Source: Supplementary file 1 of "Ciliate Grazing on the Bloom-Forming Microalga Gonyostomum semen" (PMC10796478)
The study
The authors isolated small ciliates, tentatively Urotricha cf. pseudofurcata, from Swedish humic lakes and kept them as clonal cultures with G. semen, a bloom-forming freshwater raphidophyte. They grew ciliates and algae together, counted both over 20 days, and looked for both in lake sequencing data.

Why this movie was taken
It documents directly, under the microscope, how the two organisms behave together. Ciliates are ovoid, with mean sizes of about 17 x 12 µm (strain E8) or 13 x 10 µm (strain F8). G. semen cells are much larger, up to 100 µm long; they have a cell membrane but no sturdy cell wall, and carry trichocysts that can be expelled on physical stress. The image looks like colour transmitted light, with no fluorescent marker described; single panel. Not stated for this movie: ciliate or algal strain, culture or lake sample, magnification, frame interval, playback speed. No clock or scale bar is visible in the frames seen.

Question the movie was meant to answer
What do the ciliates and the G. semen cells do when they are together?

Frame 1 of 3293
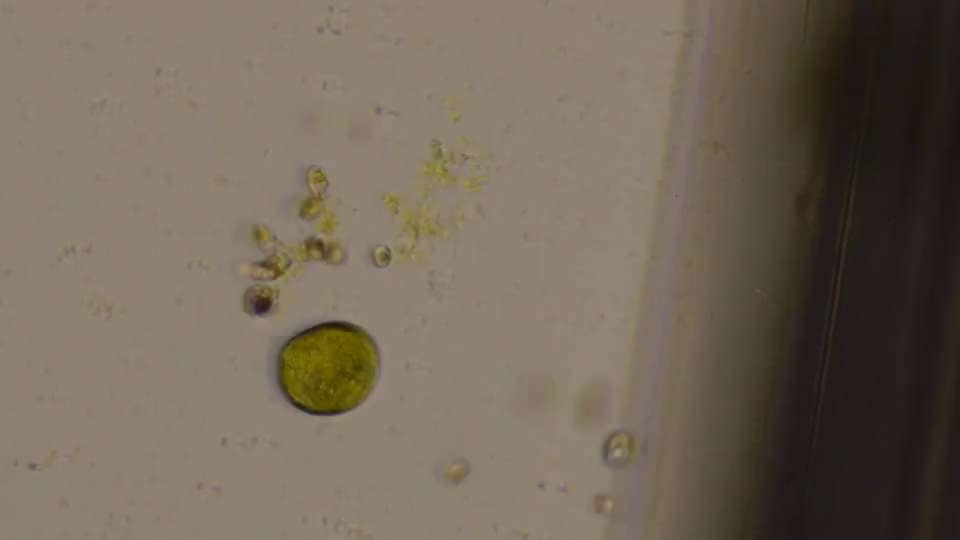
The system is a predator–prey pair of very unequal size. *Gonyostomum semen* is a large flagellate that photosynthesises with many small chloroplasts and is bounded by only a membrane; its trichocysts can be discharged under stress. *Urotricha*-type ciliates swim with cilia and, in related species, take food through a mouth near the front end into digestive vacuoles. An intact alga seems too bulky for one ciliate to swallow, so the movie can test whether ciliates attack living cells, perhaps in groups, or only scavenge ones already broken.

One alga is still whole: its chloroplasts fill it evenly inside a smooth, continuous margin. It is rounded rather than drop-shaped, which in raphidophytes often accompanies stress, though a still frame cannot show whether it is swimming. Close by, loose green granules lie scattered without an enclosing membrane, probably chloroplasts from another alga that has already burst; what burst it is not visible. Several small ovoid cells, probably ciliates, gather around this debris, and some hold green-brown or dark contents that suggest ingested algal material. Others, paler, lie apart near the chamber edge. Feeding has therefore probably begun, but no ciliate is clearly attached to the intact alga yet.

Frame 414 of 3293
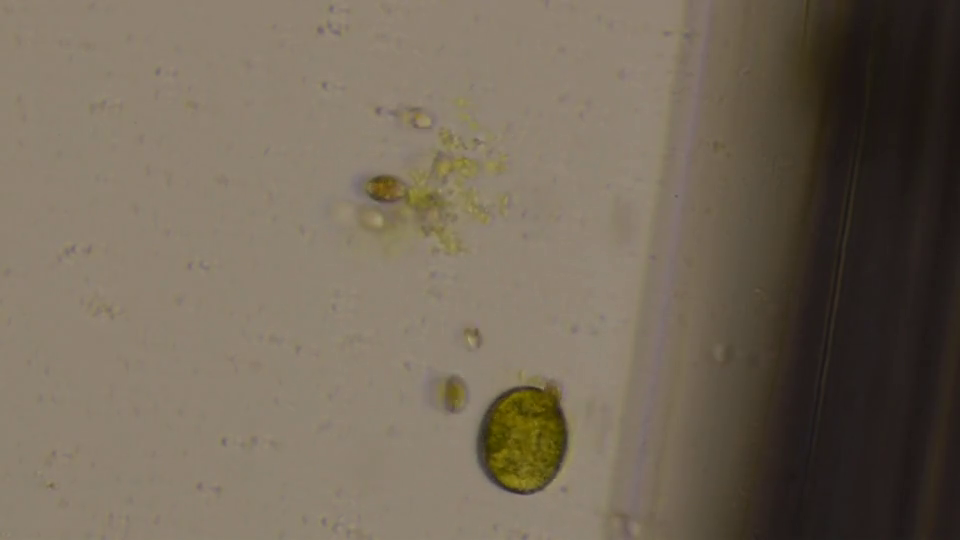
Ciliates now handle the whole alga directly, and a first few granules leave it where one has touched. At the start a dark-filled ciliate lies against the alga as it rolls past the debris, travelling about two cell diameters and changing depth before it settles. Its own flagella, flow or pushing and towing by ciliates could drive this. A paler ciliate then touches another part of the margin and leaves without visible damage.

Midway a ciliate touches the upper shoulder. About 24 frames later a few granules emerge from that slightly uneven stretch and drift outward, with no debris beside it that could supply them. This is probably a small leak through the unwalled membrane, though expelled material cannot be excluded; the spot was already uneven, so the ciliate may have found a weak place or made one. The rest of the margin stays smooth and the cell becomes more oval. Ciliates soon visit the granules, and by the end a brown-filled one sits on that shoulder.

Around the burst cell, ciliates come and go, several with dense green-brown contents that suggest ingestion. Leaking chemicals probably hold them there.

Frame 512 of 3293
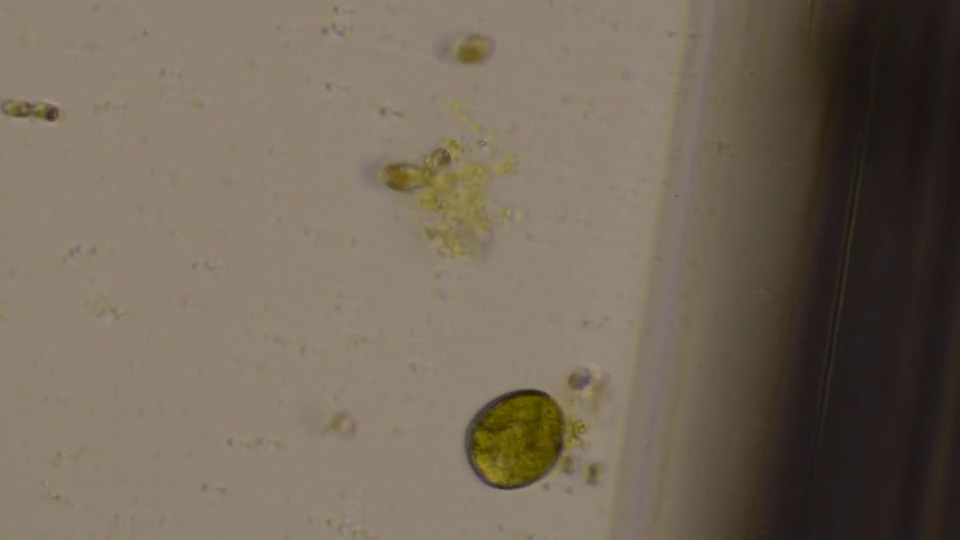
A larger leak opens at the shoulder that ciliates have been visiting. A brown-filled ciliate leaves the spot early and others touch different parts of the margin. Then a dark-filled ciliate presses on the shoulder, and within about six frames chloroplast granules emerge there, growing into a conspicuous clump over the next twenty or so. The tight order in place and time suggests that contact opened the unwalled membrane, probably by biting, suction or discharged extrusomes, none of which can be resolved; the shoulder had leaked before, so it may simply have been weak.

More ciliates then approach, and three or four crowd the clump before partly dispersing, consistent with attraction to leaked chemicals. Near the end the alga turns and the clump turns with it, so it is attached. The rest of the margin is smooth and the cell has not shrunk, so the leak stays local.

At the burst cell, one brown-filled ciliate stays at the debris edge throughout, consistent with prolonged feeding. Elsewhere two ciliates travel joined end to end, either dividing or conjugating.

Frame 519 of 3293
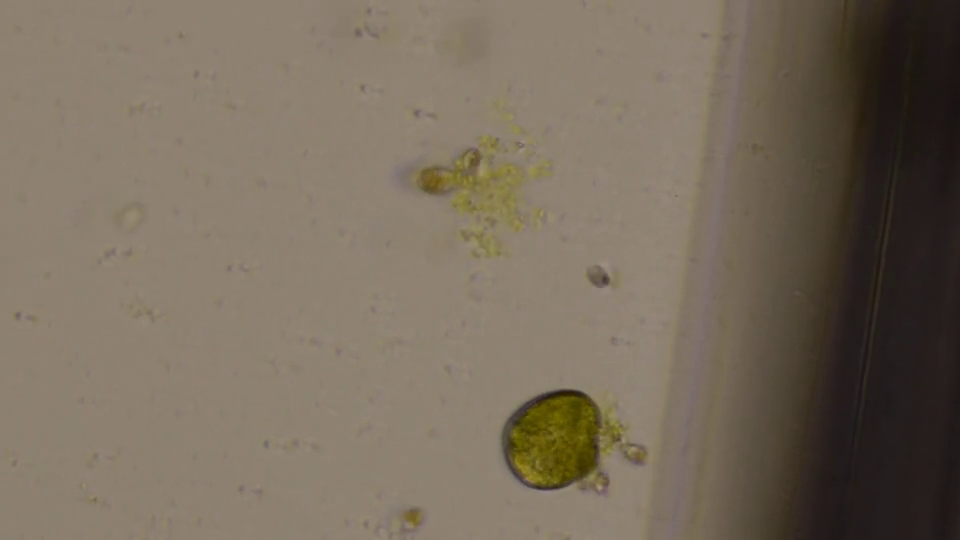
The alga's side facing the granule clump flattens abruptly and loses much of its dark, sharp outline, while the opposite side stays smooth and rounded. This need not be a breach. The change arises within a few frames, as the field slides, which blurs a thin outline, and as a ciliate presses low on the same side. The cell keeps its size and its packed chloroplasts. A dent by ciliates or a turn of the soft, unwalled cell therefore explains it at least as well as membrane failure. A small continuing leak is still possible, because the clump stays joined to this side and now stretches outward to a ciliate at its outer edge.

That ciliate and the one at the lower margin are probably feeding on or probing the leaked material. A paler one, probably from the earlier group, is now well away. The brown-filled ciliate stays at the older remains.

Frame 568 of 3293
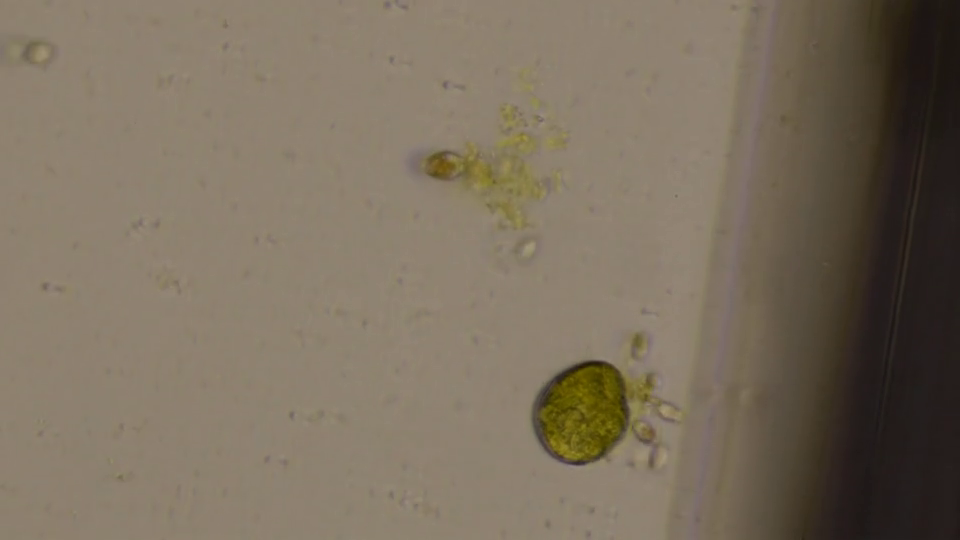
The alga holds together while more ciliates gather at the same spot. The side that had flattened bulges out again within a few frames and stays continuous, and the cell keeps its former size and its chloroplasts. A passing dent or a change in the cell's orientation explains this best; a soft, unwalled cell can spring back once pressure eases. A small leak that partly resealed is also possible.

The granule clump stays beside that margin without clear further growth, so any leak is now slow or stopped. Ciliates there turn over but rise from about two to five or so, as one larger, dark-filled individual approaches and leaves. Repeated return to one place fits chemical attraction to leaked algal material, probably with feeding on the clump; no ciliate is seen piercing the membrane.

At the old remains, the brown-filled ciliate stays on while its smaller neighbour leaves.

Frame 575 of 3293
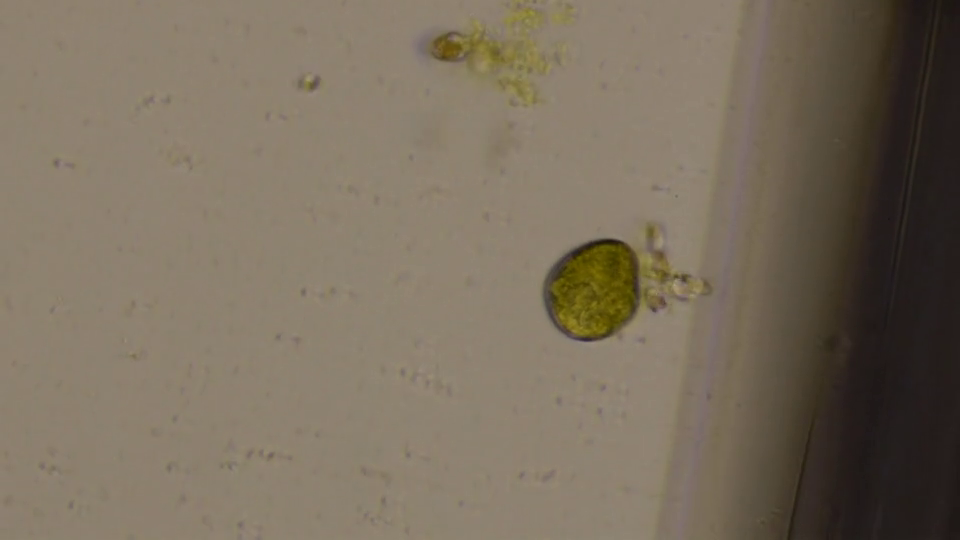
The ciliates draw closer around the granule clump, while the whole alga stays essentially unchanged. Individuals that were spaced out along this side now press against the clump or each other. The lowest one is no longer seen at its former place, and the outermost pale one now looks like two overlapping cells, so about four or five remain. Such crowding fits ciliates that slow down and feed where algal material is most concentrated, probably guided by dissolved attractants, though mouths and uptake cannot be resolved.

The alga keeps its size, its packed chloroplasts and a continuous margin, only slightly straighter beside the clump. The clump does not clearly grow, so any leak remains slow or stopped. The alga and the old remains shift together, which is stage movement, not swimming.

At those remains the brown-filled ciliate holds its place, whereas the pale one nearby has left. This supports individual differences in residence time, perhaps linked to feeding state.

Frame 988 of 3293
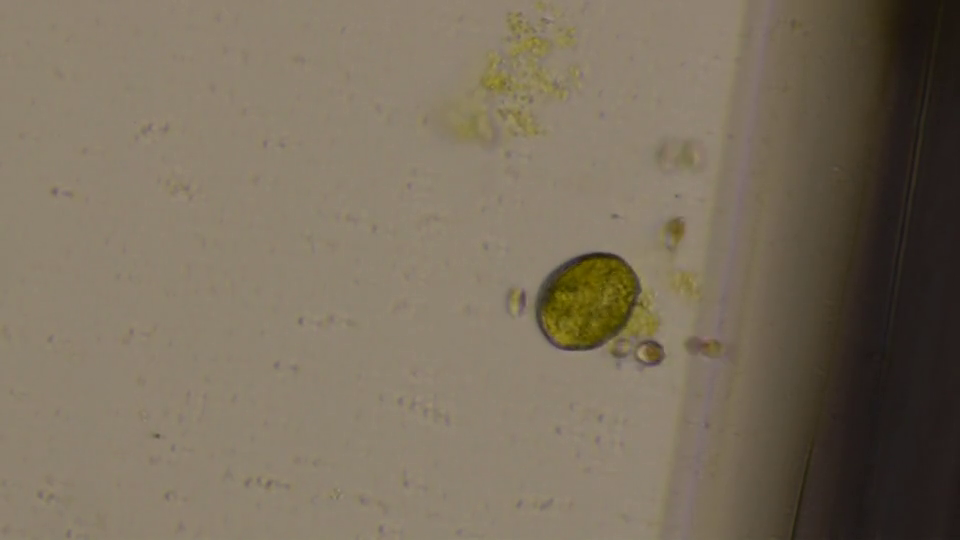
The whole alga is breached under the crowd of ciliates, loses chloroplasts, then closes most of the wound. Several ciliates press on the familiar side first. Granules break out at one point of the margin while small ciliates are right against it. The gap then widens along much of that side after most of them have gone, and a fresh granule plume joins the cell contents. Contact therefore probably starts the opening, and the unwalled membrane then tears further by itself, although no mouth is seen cutting it.

The margin re-forms gradually from its upper end until a dark line separates cell and plume, leaving only a small notch. The alga keeps its size and roughly nine tenths of its light absorption, so most chloroplasts stay inside. Many cells patch wounds by calcium-triggered membrane fusion; something similar probably limits the loss here, though a plug of cytoplasm could too.

Ciliates later return, two below the plume and one on the opposite side. At the old remains, the brown-filled ciliate draws out a strand of debris and later leaves, suggesting that individuals move between food patches.

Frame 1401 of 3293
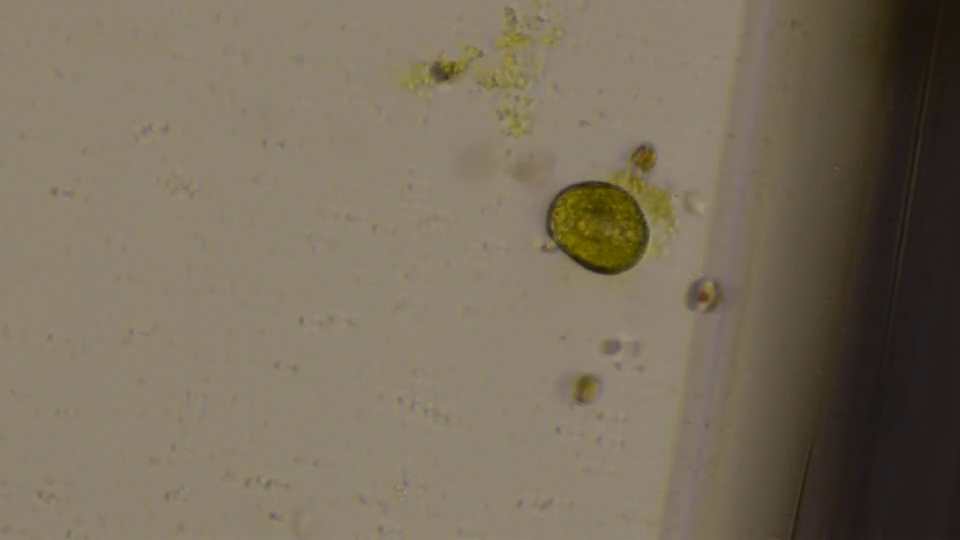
The whole alga suffers a second, much larger rupture and again seals itself. It first closes the remaining notch, so the earlier patch held. A ciliate then comes to the shoulder facing the chamber edge, away from the older plume, and within about six frames granules break out at that spot; another presses on the lower margin, where the cell is drawn into a corner. Soon much of that side has lost its dark outline and chloroplasts spill out in a broad fan, while a small ciliate stays at the upper wound edge, joined to it by a thin strand. The wound front then straightens, a margin re-forms, and the alga rounds up with nearly its former outline size and about nine tenths of its light absorption.

The opening was too wide for a simple plug to be likely. Probably the cytoplasm contracts or gels at the wound while internal membranes fuse into a new surface, cutting the lost material off. Whether the cell remains fully viable is unknown.

Dark-filled ciliates come to the spill, one holding on with its narrow end, consistent with feeding. Another sits in a strand drawn from the old remains. Contact just before a breach at the same place favours attack, but rupture of an already weakened cell remains possible.

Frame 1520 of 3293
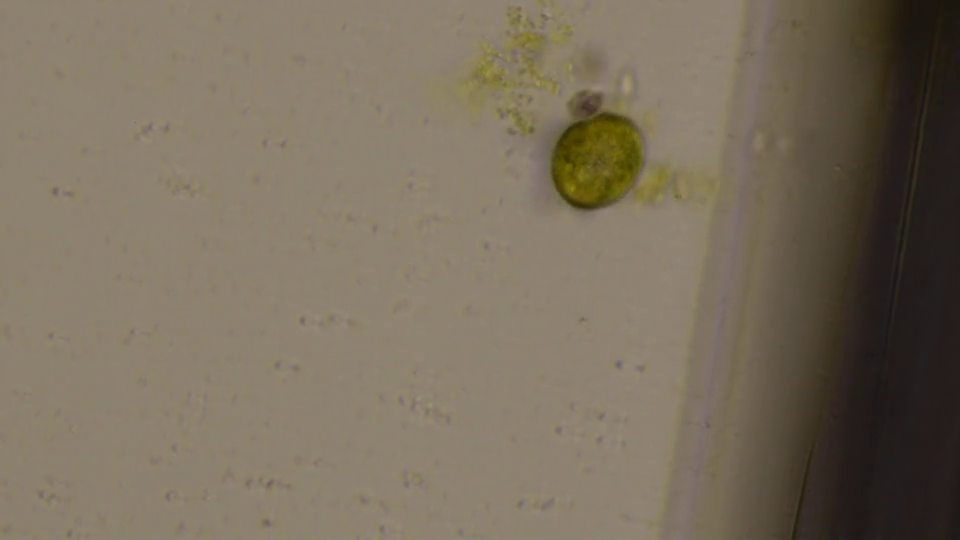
The alga's new surface holds: it keeps a continuous margin, most of its chloroplasts and nearly the same size, with no fresh breach visible. This supports real resealing after the large rupture. Its dark outline softens late on, probably because it has shifted in depth, so this need not mean its membrane is weakening. It also moves most of a cell width toward the old remains, which stay almost in place, so this is not stage movement. A dark-filled ciliate holds the spill by its narrow end on the leading side for much of the way, so it could be towing the cell through sticky strands; bumping, local flow or weak flagellar beating could also do it.

Three dark-filled ciliates work the spilled chloroplasts at first. Most soon leave, the holding one last, and the spill thins and breaks into patches, probably through both grazing and stirring by ciliary currents. The brown-filled individual has also left the strand at the old remains.

By the end, a dark-filled ciliate presses on the alga's intact side facing those remains, away from the spill. That suggests interest in the cell itself, but contact alone is not attack.

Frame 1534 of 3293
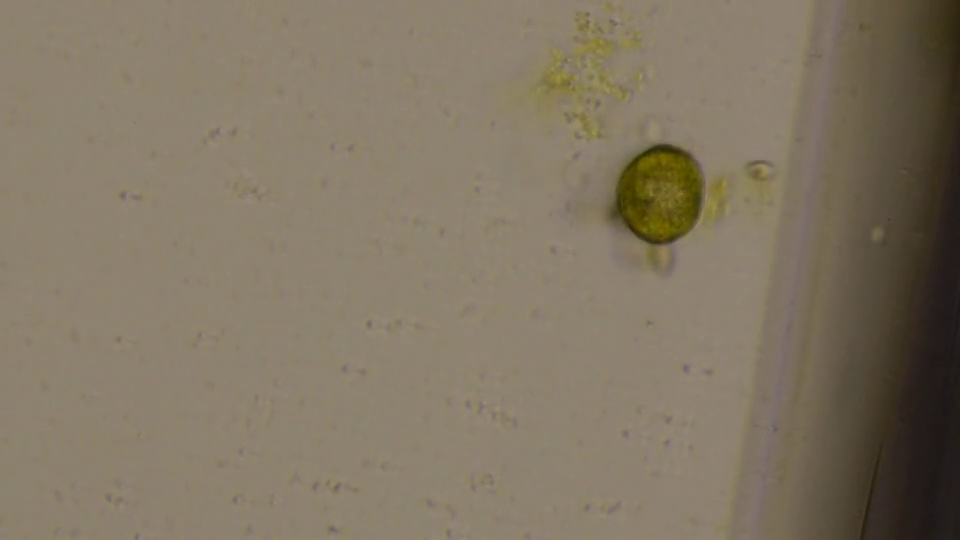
Ciliates now make brief visits to the alga rather than sustained contact, and the alga stays sealed. The dark-filled individual that pressed on the side facing the old remains leaves almost at once, so that contact caused no visible breach. A brown-filled ciliate and a neighbour then come to the same side while paler ones reach the opposite side. Soon the brown-filled one is gone, leaving a pale ciliate against the far margin and another at the outer spill. This quick turnover suggests searching, with cells turning back repeatedly where dissolved algal material is strong.

The alga keeps its size and packed chloroplasts, and its outline sharpens again, supporting a depth change rather than membrane weakening. It moves about a third of its width away from the old remains, reversing its earlier drift; jostling by ciliates or weak flagellar beating could do this. A small dark point appears on the side opposite the spill, perhaps an out-of-focus ciliate or a new bulge. The outer spill looks fainter, consistent with dispersal or grazing.

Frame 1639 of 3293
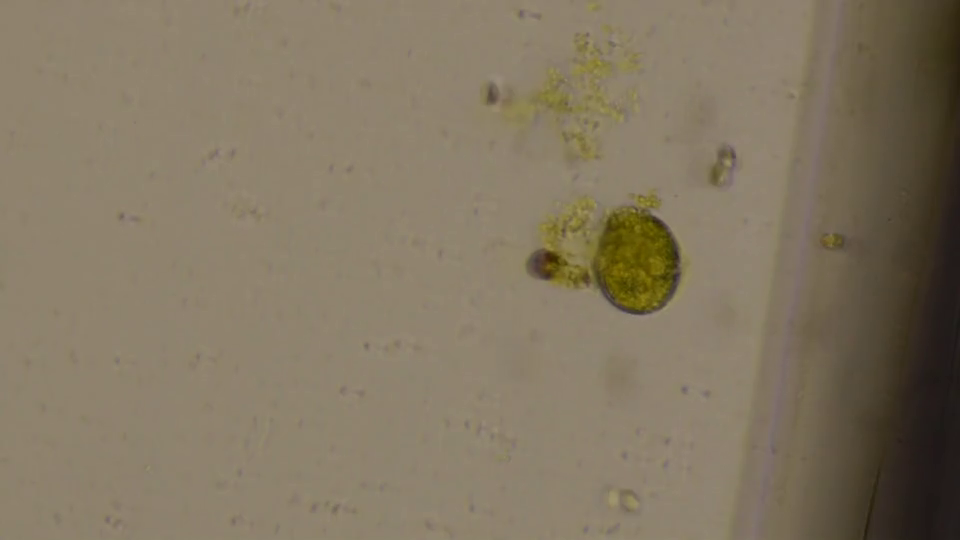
Ciliates now settle at the alga instead of just visiting it, and the alga starts to leak again. Two brown-filled ones stop beside its lower margin with chloroplasts between them and the cell, then only one is clearly left. It stays with the granules as they shift round to the side away from the chamber edge and ends at the tip of a granule strand, with a smaller brown cell, probably another ciliate, at the strand's other end against the alga. They are probably feeding and perhaps pulling.

On the side facing the old remains, where a dark-filled ciliate pressed earlier, a few specks appear at the margin. Small ciliates then crowd there, and a clump of chloroplasts rises from that spot within a few frames, probably a small leak drawn out by them. The cell then turns slowly, carrying the clump past its top and the lower granules round its side.

Near the end a pale ciliate touches the top beside this clump while the small brown one touches the side. By the last frame the margin between them is flattened and has lost its dark outline, suggesting a fresh opening, though a tilt of the cell could look similar. Most chloroplasts remain inside.

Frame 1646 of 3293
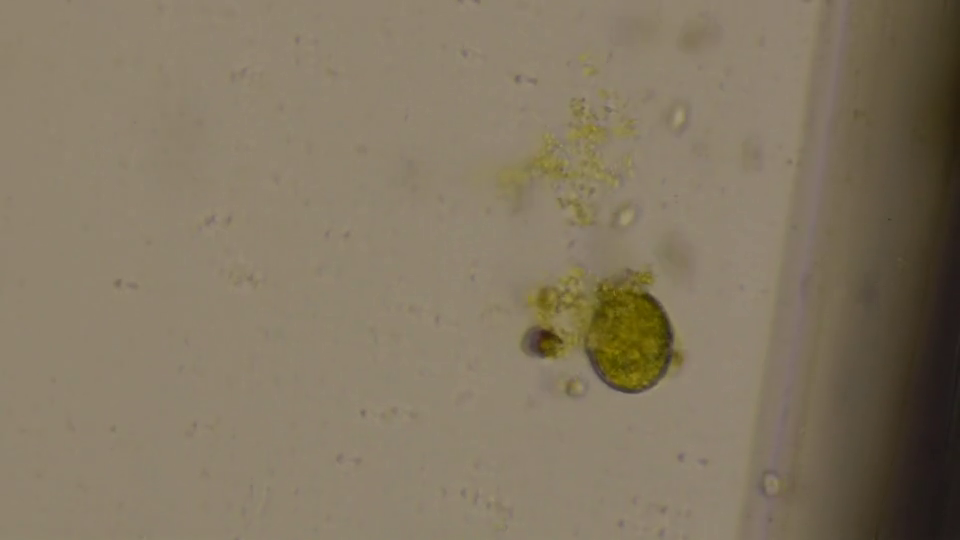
The alga's wound is opening wider, which supports the earlier suspicion of a fresh leak. Its upper margin, distinct from the nearby granule clump a few frames ago, has become ragged and now merges with that clump, and the gap extends down the shoulder facing the spill. The far and lower margins stay smooth, so the failure is local: the unwalled membrane has probably given way at or near an earlier patch, letting chloroplast-rich cytoplasm out. The cell is at most slightly smaller and keeps most of its chloroplasts.

The brown-filled ciliate holds its place, but the granule strand linking it to the alga has largely gone, leaving granules packed against its alga-facing end. It has probably eaten or pulled away part of the strand. Other small cells, probably ciliates, now appear within the spill, below it and against the alga's intact far side, consistent with recruitment by leaking material. No ciliate is visible at the upper opening itself, so its cause remains unresolved. The alga and old remains shift together through stage movement.

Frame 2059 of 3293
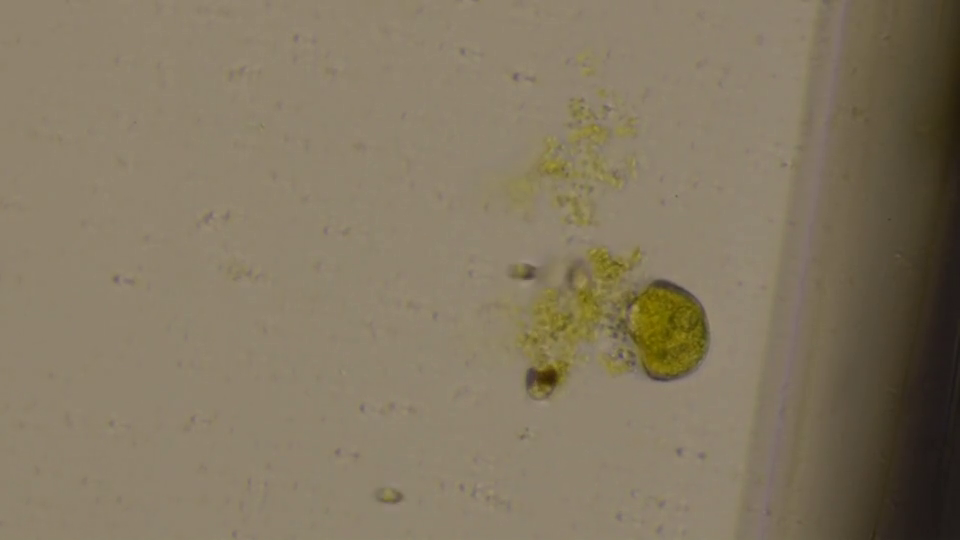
The alga undergoes another large rupture, then seals for a third time. The opening spreads along the side facing the spill, and chloroplasts escape with colourless, grainy material, probably cytoplasm and vesicles. This confirms the fresh leak suspected earlier. The remaining chloroplasts then draw back behind a straight front, with a pale, largely chloroplast-free zone outside it. Thin dark boundaries cross this zone and gradually become a nearly continuous margin with a shallow indentation. Cytoplasm probably contracts while membranes fuse across the gap, abandoning the outer material. The cell ends shifted away from its spill. It covers almost the same area as just before the rupture but absorbs about a third less light, so it has lost far more chloroplasts than in the earlier ruptures, and water or cytoplasm probably fills the difference. A rounded body inside it may be the nucleus; keeping it would matter for recovery.

The brown-filled ciliate stays at the spill's outer edge throughout, consistent with prolonged feeding, and two others reach the spill by the end. No ciliate is evident at the wound as it widens, so continued attack there is not needed; earlier injury or osmotic stress could have driven it.

